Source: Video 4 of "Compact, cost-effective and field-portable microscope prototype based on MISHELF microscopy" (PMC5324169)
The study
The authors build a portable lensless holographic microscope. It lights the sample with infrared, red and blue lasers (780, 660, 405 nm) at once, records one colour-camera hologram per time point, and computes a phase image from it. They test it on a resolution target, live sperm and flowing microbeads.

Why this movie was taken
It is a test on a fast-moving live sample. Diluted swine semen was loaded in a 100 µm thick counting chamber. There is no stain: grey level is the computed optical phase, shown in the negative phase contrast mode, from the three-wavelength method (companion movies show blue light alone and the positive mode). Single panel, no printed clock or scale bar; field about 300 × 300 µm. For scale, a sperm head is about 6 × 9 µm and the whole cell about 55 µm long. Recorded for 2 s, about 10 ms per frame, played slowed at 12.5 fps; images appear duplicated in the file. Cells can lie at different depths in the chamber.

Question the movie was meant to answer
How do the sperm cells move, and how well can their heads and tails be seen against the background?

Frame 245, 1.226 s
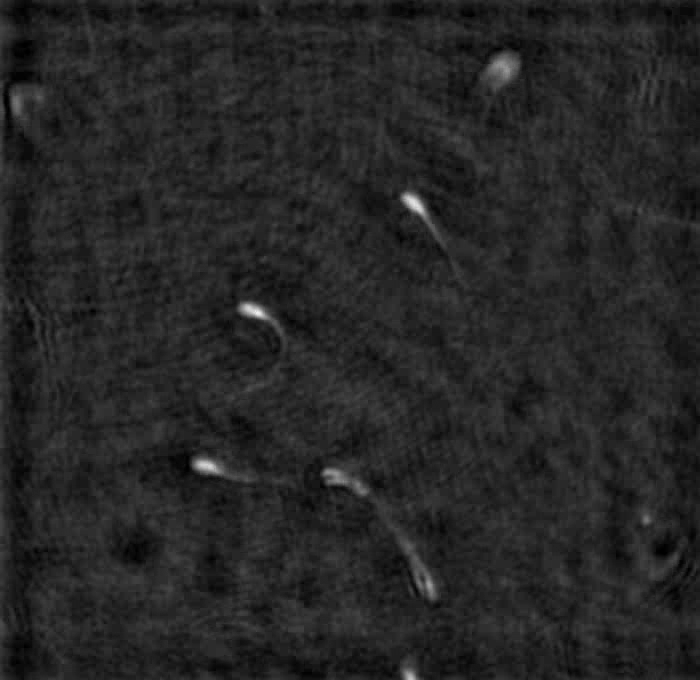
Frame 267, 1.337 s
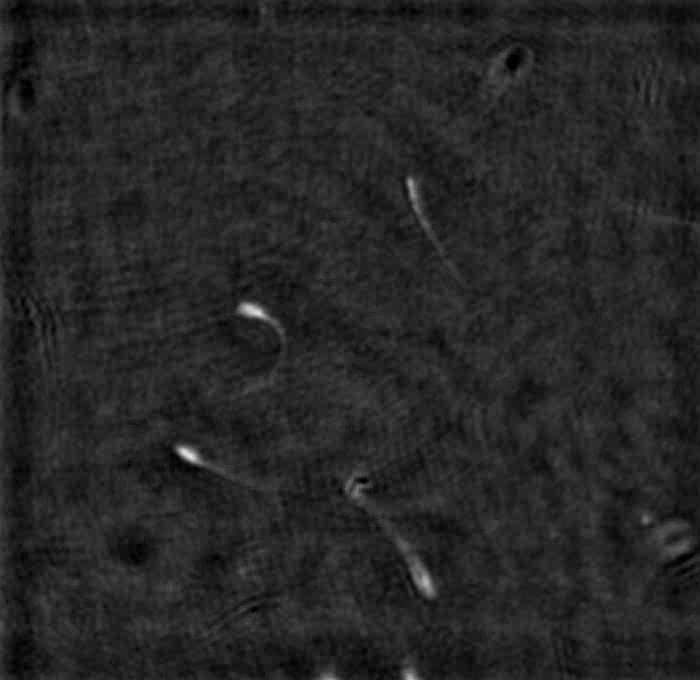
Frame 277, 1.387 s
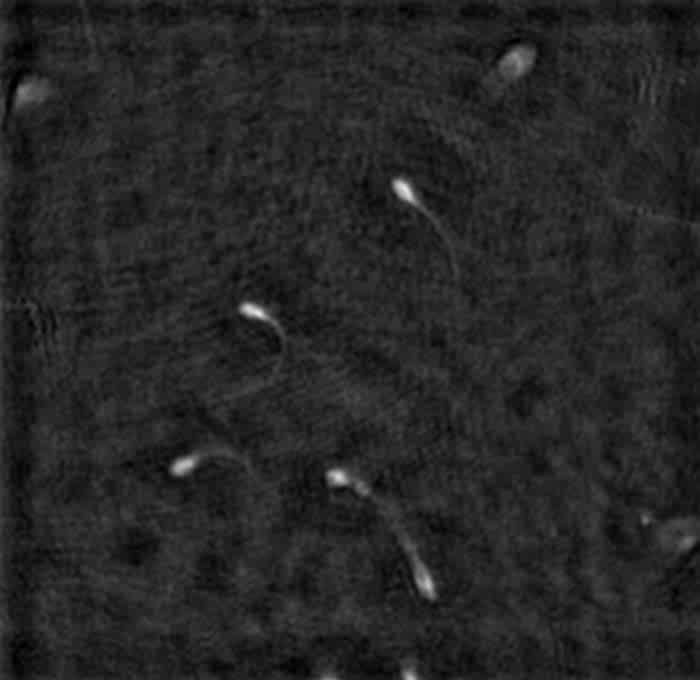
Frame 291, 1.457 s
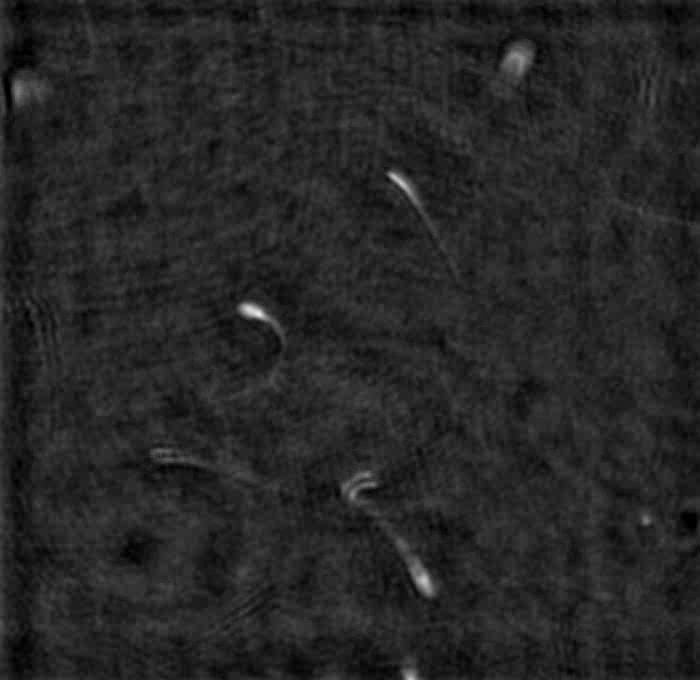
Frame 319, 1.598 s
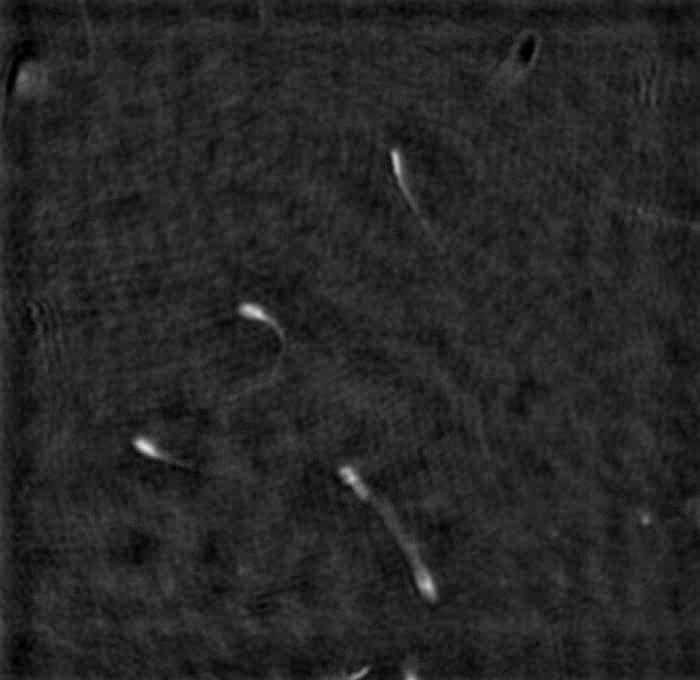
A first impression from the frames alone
The anchored pair changes state at both ends together: the fixed head turns from dark-cored to bright as the far body switches from flickering in line to sideways hooks. Seen: until about 1.25 s the stationary cell's head keeps a dark slit. The far body mostly alternates dark and bright near the shaft line, with only small sideways bends. Between about 1.26 and 1.34 s the far body becomes compact and curled, and the head about 70 µm away turns bright and stays so to the end. Afterwards the far body makes large in-plane folds (about 1.45, 1.71 and 1.90 s). Inference: a dark core in free swimmers accompanies edge-on views, so the whole structure may have rolled by roughly a quarter turn about its shaft, turning out-of-plane flexing into in-plane flexing. That would mean the two ends are mechanically joined, not merely overlapping in projection. A coincidental tilt or focus change at one end is the main alternative.

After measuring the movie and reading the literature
Stuck sperm brightens as its far end folds
In one stuck pig sperm, the head changes from dark-cored to bright in two steps, and afterwards its tiny shifts follow the bending of the structure's other end about 47 µm away, so the two ends are probably joined, but a turn about the long axis is not shown.

First, what failed or could not be run. Refocusing raw holograms through depth would settle the question and is impossible here. A second test, head width, came out against the proposed quarter turn: the stuck head is 6.6 µm wide while dark-cored and 5.4 µm when bright, whereas an edge-on head should start narrow. In the one free swimmer measured, dim views are 3.2 µm wide and bright ones 7.1 µm. Everything below concerns one structure and one event.

The change itself is real but gentler than described. The head's dark core partly fills at 0.92-1.05 s, then jumps from 38 to about 120 grey levels at 1.30-1.36 s and stays bright. All three other reconstructions of the recording show the step; the static neighbour's head does not. In the same 1-2 holograms the far body curls. Afterwards its dark flashes drop from about 30% of frames to 3%, and it folds by up to 65°. Some sideways bending existed before, and the head began changing about 0.3 s earlier.

The stronger result is coupling. After 1.37 s the head's shifts, about 0.4 µm, follow the far-end angle at r=-0.82, or -0.73 without the largest fold; time-shifted data reach 0.47, and the static control head gives -0.15. It survives filter changes and a head-only box at moderate thresholds, and fails at the highest threshold, where few pixels remain. Before 1.31 s it is not established. The authors' 3D plot puts both ends at about 28-41 µm depth, so the ends are not clearly separated in depth.

The two ends are therefore probably one mechanical structure (0.8). It reoriented, by rolling (0.4) or by tilting or shifting in depth towards the reconstructed plane (0.35). The latter suits the wide, dark-cored early head; the former suits the new in-plane folds. A passing swimmer could have touched the structure at the first step, 46-50 µm away, but less plausibly at the second, 57-62 µm. The cause is untested.

The "pair" may be a single sperm. The shaft is 47 µm and the far body opens into a 14.5-20 µm double strand, as a folded tail would. Linkage would then be trivial.

The paper's sperm passages and both sperm figures do not report this. Head reorientation in steps, tethering, and out-of-plane beating of tethered sperm are published. What remains new is one lasting two-step change in one stuck structure.

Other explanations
(1) Tilt or depth change of the joined structure towards the reconstructed plane, no roll: 0.35. For: early head is a wide dark-cored ellipse like the out-of-focus cells at the top of the field, and becomes compact and bright; the far body loses dark flashes too. Against: in-plane folds not predicted; propagating the late image ±12 µm as a pure phase object barely changes the core (assumed phase scale, no amplitude: weak); authors' plotted head depth range does not grow after about 0.45 s (later dots overprint). (2) Change confined to the fixed head (focus or tilt), coincident with a spontaneous change of beat plane at the far end: 0.15. Against: coupling. (3) Passing swimmer as trigger: 0.2, compatible with the above. Its head was 46-50 µm away at the first step, so a 55 µm cell could still reach, but 57-62 µm at the second (tracking unreliable after 1.3 s). (4) Identity: one sperm with a folded or coiled distal tail rather than a pair: 0.5. For: 47 µm to the hinge, two-stranded far body. Against: as bright as a head, authors track it separately; head plus midpiece would also fit. If one cell, the linkage is trivial. (5) Artefact of display, codec or reconstruction: <0.05; curled head stays at 180-210 without a step; all three other reconstructions agree.

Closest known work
NEAREST OPENED: PMC4354980 (passages): mouse sperm roll in beat-locked productive or abortive steps that change head brightness; tethered sperm and sperm attached in duos are shown. Same: stepwise reorientation read from head brightness. Differs: attachment was said to PREVENT rolling; duos joined at heads. PMC6023239 (passages): holography of tethered mouse sperm, large Z excursions of the flagellum without rolling, head pivoting as the flagellum beats; this already explains a stuck head moved by its tail. No lasting mid-record switch in the passages. PMC6199306 (passages): lensless holography of free bovine sperm, head spin read from phase wrapping. PMC9918952 (passages): MISHELF review, nothing similar in them. Not opened, abstracts only: PMC10729817, PMC5680276. LEFT AS NEW: only one lasting, two-step change in one stuck structure with coupling seen afterwards; searches were few and limited to titles and abstracts.

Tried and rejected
Head-width test of a quarter turn: against. Artefact from frames, codec or whole-field brightness: rejected. First static control boxes missed the curled cell's head and were replaced; one pixel at its neck did drift 69 to 101. The bottom sperm's patch fell 81 to 64 across the step, not a clean control because another cell enters there. Coupling before 1.31 s: not established. Depth time course from Video 5: dots overprint (a check failed on memory); extra views add no time course. Defocus simulation: weak. Core brightness may track the angle because the head shifts under a fixed box. In-plane fold count is small: two large folds, with smaller beats near 12 Hz.

